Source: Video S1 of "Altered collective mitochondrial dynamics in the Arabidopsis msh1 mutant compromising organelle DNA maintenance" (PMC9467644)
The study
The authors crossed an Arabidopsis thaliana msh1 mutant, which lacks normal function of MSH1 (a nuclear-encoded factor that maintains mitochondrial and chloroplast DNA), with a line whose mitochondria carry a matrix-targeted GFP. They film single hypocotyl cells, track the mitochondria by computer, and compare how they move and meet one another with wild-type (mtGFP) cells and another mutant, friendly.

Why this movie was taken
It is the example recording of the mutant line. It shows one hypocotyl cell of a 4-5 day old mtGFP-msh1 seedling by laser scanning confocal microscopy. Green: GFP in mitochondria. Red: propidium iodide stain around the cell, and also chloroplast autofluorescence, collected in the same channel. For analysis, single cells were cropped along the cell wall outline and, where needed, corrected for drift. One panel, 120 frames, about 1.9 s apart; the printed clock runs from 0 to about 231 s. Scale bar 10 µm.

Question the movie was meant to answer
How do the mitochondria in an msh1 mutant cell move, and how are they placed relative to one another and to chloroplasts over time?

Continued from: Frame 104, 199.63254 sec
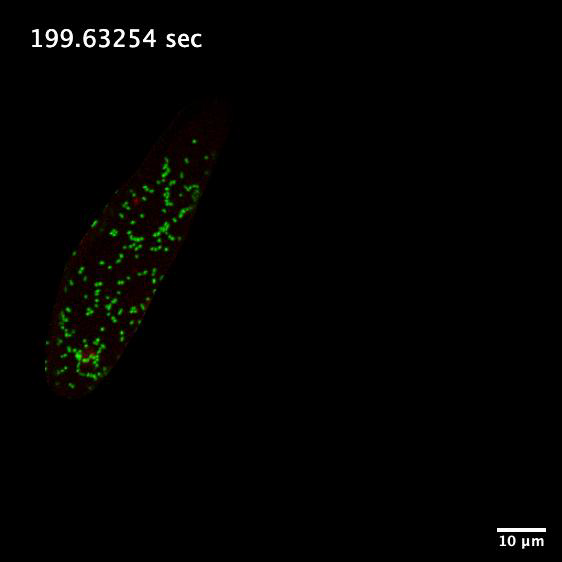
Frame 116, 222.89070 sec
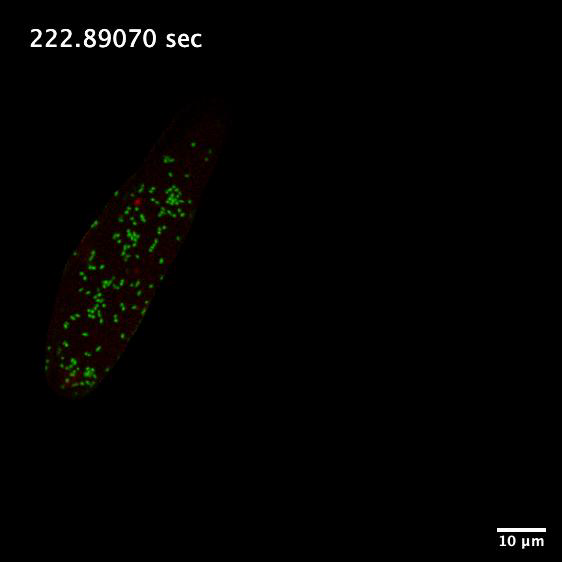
The cell drives its lower chloroplast deep into the lower end, and mitochondria remain crowded around it. The chloroplast travels about 5 to 6 µm, fastest between 207 and 211 s at roughly 0.6 µm/s, and its autofluorescence, already weakening, dims further by 217 to 223 s, probably as it leaves the optical section where the cell curves. The beaded loop breaks up by 203 s. Mitochondria surround the chloroplast, gather ahead of it by 207 s, then pack on its inward side by 219 s. Few remain at its former position, so here they may share its transport, although the narrow end could also crowd them.

In the upper half, rows along the opposite wall draw together from about 215 s into a tight cluster by 223 s. The compact clump parked for almost 40 s opens into a short row at 202 s, though two or three mitochondria linger there, so that hold was releasable too. Just inward of it, another group stays compact from 211 to 219 s, then stretches into a column. A small mitochondrial group on the wall between the chloroplasts never moves; it may be tethered or off active tracks, but it lies right on the wall outline and could belong to a neighbouring cell.

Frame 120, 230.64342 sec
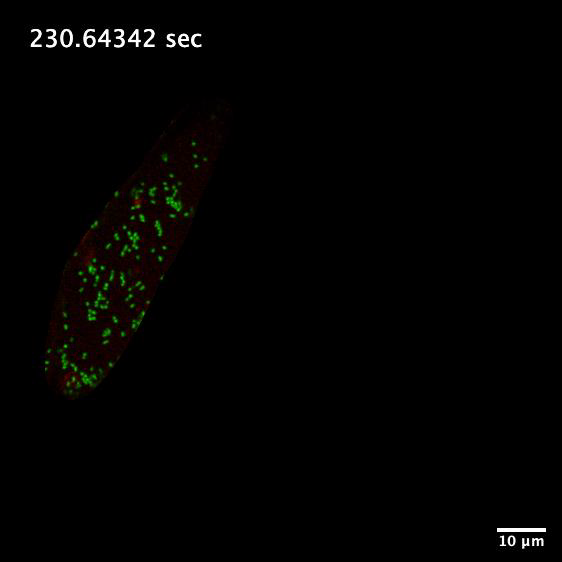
The cell ends the recording still exchanging mitochondrial neighbours while holding a few in place. The dense cluster along the opposite upper wall stretches into a line by 227 s and repacks smaller by 231 s. A straight beaded chain below the small plastid lasts only one frame, at 225 s, which fits brief use of an actin track.

The lower chloroplast stays near the lower end and its autofluorescence remains faint, consistent with lying partly out of the section. Mitochondria stay packed at its inward side, though the narrow tip may confine them. A faint autofluorescent patch strengthens from 225 s along the wall between the two chloroplasts, probably a third chloroplast entering the layer; mitochondria pack at its edge by 229 s, then loosen. The small wall group nearby still does not move.

Over nearly four minutes, this mutant cell combines frequent, mostly transient encounters with local retention. Whether that differs from wild type needs the tracked comparison.

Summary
Mitochondria in this msh1 mutant hypocotyl cell remain many small, separate bodies that constantly change neighbours in a thin cortical layer. In plant cells generally, myosin carries mitochondria along actin. The brief beaded lines here, for example at 35, 91 to 95 and 112 s, fit that, although actin is unlabelled. Mitochondria gathered into clusters and dispersed within about 2 to 20 s: the dense groups at 116 s had opened by 128 s, and a cluster near the upper side wall was tightest at 134 to 136 s and had opened by 140 s. Separate dots re-emerged, so clustering did not mean wholesale fusion.

Other mitochondria stayed parked for tens of seconds, then some left. Sparse areas filled and emptied again, so they are not fixed barriers, although the imaged depth also drifted, with mid-cell mitochondria blurred between about 40 and 85 s. The lower chloroplast was nearly still until about 80 s, then travelled roughly 22 µm to the lower end, fastest at 207 to 211 s. The upper chloroplast left and re-entered view with that depth drift; the spot beside it is a separate, probably small plastid.

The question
The movie answers this partly. Mitochondria mix fast local rearrangement with pauses, and are placed as singles, pairs, chains and shifting clusters across the cortex (0, 72, 116, 172 and 231 s). The nearest neighbour lay on average roughly 1.6 to 2 µm away, depending on how dots are detected. A published wild-type cell averaged 2.0 µm (PMC8136767), but this is not a matched comparison. Most chloroplast contacts looked transient: neighbours regrouped while the lower chloroplast was slow (101 to 109 s), and it left a cluster behind at 153 to 161 s. Close neighbours of that chloroplast rose from about three early on to about six after 186 s, though its shift away from the wall and the narrow tip may explain this. At the small plastid, at least one mitochondrion stayed within about 1 µm from 109 to 167 s, possibly through successive partners.

Individuals cannot be followed securely across 1.9 s gaps by eye, and stacking in depth can mimic contact. One mutant cell cannot show what msh1 changes; that needs tracked wild-type and *friendly* cells.

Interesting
1. The lower chloroplast starts a long directed run after about 80 s, averaging roughly 0.15 µm/s with stalls and bursts to about 0.6 µm/s. The movement is clear, the cause is not: streaming, actin-based transport or a response to the imaging laser are possible. In leaf mesophyll, chloroplast relocation uses chloroplast-actin and phototropins (PMC8137707). Changing laser dose, using phototropin mutants and labelling actin would separate these.

2. Clusters repeatedly form and open near the upper wall opposite the upper chloroplast (for example 134, 178 and 221 s). This could mark an actin junction or cytoplasmic pocket that promotes encounters. Mitochondrial density there averages only moderately above three other sites I compared, so I am moderately sure the site recurs. Density maps from more cells, actin imaging and latrunculin treatment would test it.

3. Some mitochondria stay put beside fast exchange: a clump held for almost 40 s before opening at 202 s, and the small plastid's nearly 60 s association. This suggests releasable tethering or isolation from tracks. In mesophyll, mitochondria associated with chloroplasts move by short, actin-independent wiggling (PMC7935954), which may be related. I am confident about the pauses, less about tethering; the still group on the wall outline could belong to a neighbouring cell. Three-dimensional imaging with ER, membrane and actin markers would test this.

